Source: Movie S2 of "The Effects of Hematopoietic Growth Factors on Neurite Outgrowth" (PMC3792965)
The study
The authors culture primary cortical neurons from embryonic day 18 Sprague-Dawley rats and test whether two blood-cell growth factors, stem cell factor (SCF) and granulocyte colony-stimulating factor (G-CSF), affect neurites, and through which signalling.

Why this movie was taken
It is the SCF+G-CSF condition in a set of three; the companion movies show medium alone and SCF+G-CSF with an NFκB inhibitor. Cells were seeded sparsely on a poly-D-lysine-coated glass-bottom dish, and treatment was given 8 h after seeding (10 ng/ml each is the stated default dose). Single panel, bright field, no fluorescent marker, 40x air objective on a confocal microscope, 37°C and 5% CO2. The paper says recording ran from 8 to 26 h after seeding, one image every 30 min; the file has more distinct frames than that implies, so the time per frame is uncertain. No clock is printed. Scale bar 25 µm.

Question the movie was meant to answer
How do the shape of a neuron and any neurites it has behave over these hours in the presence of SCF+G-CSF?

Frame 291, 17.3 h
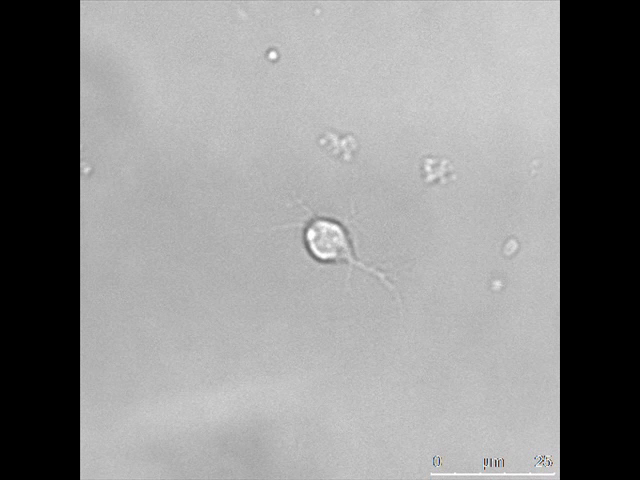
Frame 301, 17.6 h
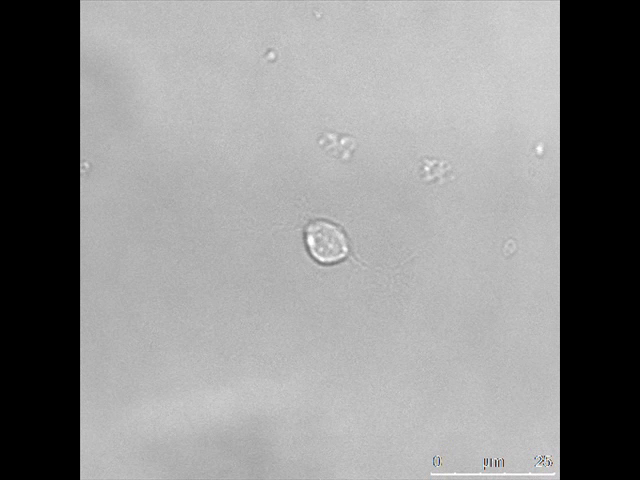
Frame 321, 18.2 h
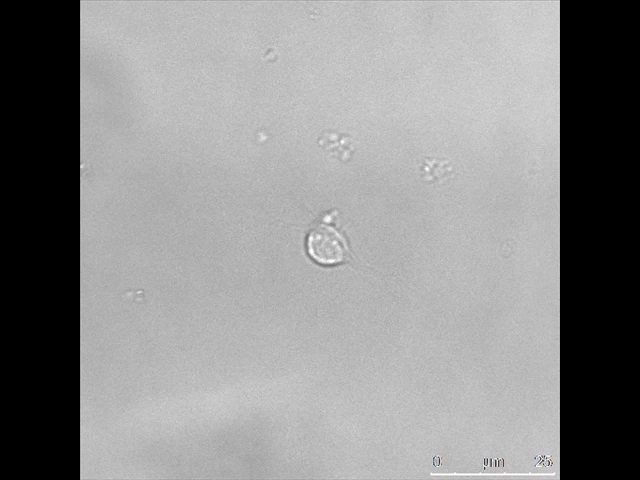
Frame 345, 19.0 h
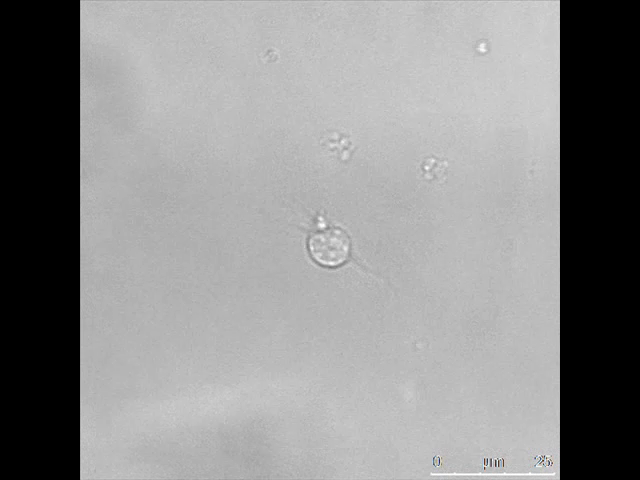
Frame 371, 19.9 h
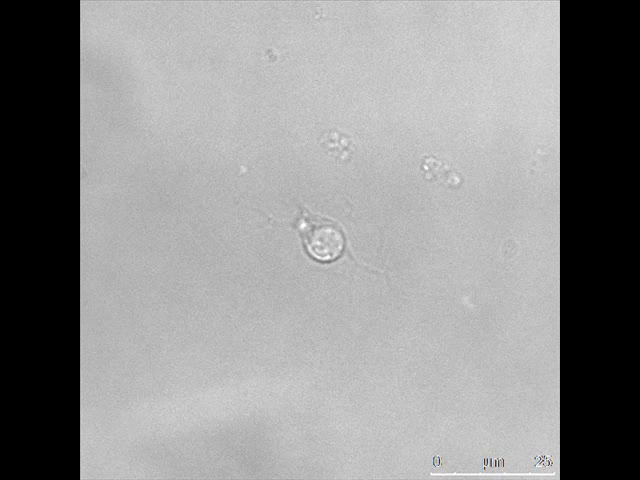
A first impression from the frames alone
The leading growth cone returns to, and then stays at, one spot on the dish for most of the recording. Seen in frames: measured against the field rather than the soma, the branch point at 17.3 h, the kink at 19.3 h, the bent tip at 19.8-20.3 h and the filopodia-bearing node from 20.8 to 26.0 h all lie within roughly 1 µm of the same place. The soma tapers, shifts and rounds, the shaft changes path, and filopodia come and go around this point. At 16.6 and 18.8 h a thin tip reached a few micrometres beyond it, yet the node did not advance. The notes record a constant shaft length but not this fixed dish position, nor its possible start at 17.3 h. Established knowledge: growth cones normally advance, pause and withdraw, and poly-D-lysine is meant to be roughly uniform. Inference: the neuron has a long-lived adhesion there, or a local coating patch holds the growth cone. It would then build complexity by radiating filopodia from an anchor instead of elongating, even with SCF+G-CSF present. Continuity between 17.3 and 19.3 h is uncertain because focus drifts.

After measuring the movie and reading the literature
A neurite hub keeps one place, branches outward
In one rat cortical neuron, the point where the main neurite fans into fine branches was within one micrometre of the same dish position in 14 of 15 images over seven hours, but a thin process still reached well beyond it, so the spot looks like a settled branch point or paused growth cone rather than a barrier to growth.

Three things the claim needs are missing. There is no adhesion, microtubule or coating marker, so anchoring cannot be tested. Defocus and 30 min sampling break the record between 17.5 and 19.5 h. Two automatic hub finders did not confirm the tight position, so it rests on my readings.

The neuron stays round for about eight hours of recording and then puts out two opposed neurites. The file holds about 38 exposures, each shown for 15 frames, and Fig. 6 panels agree with 30 min per exposure.

In shuffled, offset crops the hub of the lower-right neurite was confidently readable in 14 of 15 exposures from 19.5 to 26.5 h, all 14 within 0.93 um of one point; bead drift is about 0.2 um. Before that, a neurite passed the place at 17.0 h with its tip 5.3 um beyond, and at 19.0 h the swelling was 1.8 um away. "Returns to one spot" is therefore unproven, and the dwell is seven hours, not most of the recording.

The soma hardly moves, so a neurite of constant length would give a nearly fixed hub anyway; scatter is 0.56 um in the dish frame and 0.92 um relative to the soma. Nor is this hub unique. The opposite neurite has one in 8 of 10 exposures within 1 um. In the inhibitor movie a hub close to the soma was readable in 7 of 15 exposures, all within 0.64 um. In medium alone, 4 of 9 readable positions were within 1 um. These are single cells, so nothing follows about SCF+G-CSF.

Branching instead of elongating is contradicted in part. A thin process was detected beyond the hub in 11 of 15 exposures, reaching 8-9 um at 21-23 h and 12-15 um at 25-26.5 h, with a fall to 7.5 um between; 0 of 75 empty placements exceeded 7 um. Other arms recur between successive images (median correlation 0.64, empty sites 0.23) but have largely changed after 2.5 h (0.26).

The simplest account is a consolidated branch point, or a paused growth cone becoming one. That is inference; what is seen is the position, the outward process and the arms. Nothing visible lay at the point beforehand, though a coating patch would be invisible.

The passages read in the paper do not mention this, and Figs 1, 2, 5 and 6 do not plot it. The nearest opened work describes near-stationary Aplysia growth cones on polylysine and long-lived hippocampal branches. What is left is one measured case of a familiar behaviour. Imaging adhesions and microtubules at intervals of minutes would separate anchoring from consolidation.

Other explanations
1. Especially long-lived adhesion at the node (about 15%). For: 14 of 15 exposures within 1 um while shaft and soma change shape. Against: no marker; soma moves too little to test holding; similar hubs elsewhere. It may coexist with the leading account.
2. Sticky coating patch or hidden debris (about 5%). For: a side process from the same soma also reaches the hub at about 23.5-25.5 h (by eye). Against: nothing visible at the point in the median of 17 pre-arrival exposures, although a coating patch would be invisible.
3. Contact with the cell's own side branch (about 5%). Against as a cause: the hub is in place at 19.5 h and the side branch is first clear at about 22 h (by eye).
4. Different branch points merged into one by my reading (about 5% for 19.5-26.5 h, substantial for linking 17.5 to 19.5 h). For: finders scatter, k30 has two candidate centres, arms change over 2.5 h. Against: confident readings agree within 0.93 um.
5. Drift, focus or repeated frames: excluded for late exposures by the bead and by counting one exposure per 15 frames.

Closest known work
Nearest opened: PMC4870373 (passages). Aplysia bag-cell growth cones on poly-L-lysine are in a steady pausing state with very little net advance. Same: stationary growth cone on polylysine. Differs: species, growth cones far larger.
PMC8714070 (passages). Mouse hippocampal branches followed for up to 24 h: most filopodium-derived branches stay stable, those from growth-cone splitting or lamellipodia tend to collapse. Differs: lifetime, not dish position.
PMC3871609 (passages). Rat cortical axons in slices pause after high-frequency stimulation and recover in about 30 min. Differs: imposed, brief.
PMC3012734 (passages). N1E-115 filopodia on adhesive lines stable for hours; on plain substrate unstable with frequent collapse. Differs: cell line, patterned laminin.
PMC6793021 (Szebenyi 1998): not opened, unavailable; only its title, on branches from regions demarcated during pausing, was seen in the references of PMC3871609.
What is left as new: only the measured dish position of one hub in one rat cortical neuron over 7 h.

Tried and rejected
Automatic hub finders did not confirm the tight position; rejected because they were drawn to the shaft or window edge on nodes plain by eye, but the negative result stands. A persistence map gave S1 as high a value as S2 (1.00 against 0.93 at 8-14 um from the soma centre), confounded by S1's halo and crowded short processes; it does not support uniqueness. My first statement that neither companion shows a comparable hub was by eye and was withdrawn after the shuffled reading. The first statement that arms recur throughout was narrowed after an empty-site control and a lag test. The pre-arrival median cannot see polylysine. The east-process detector covers a narrow band only.

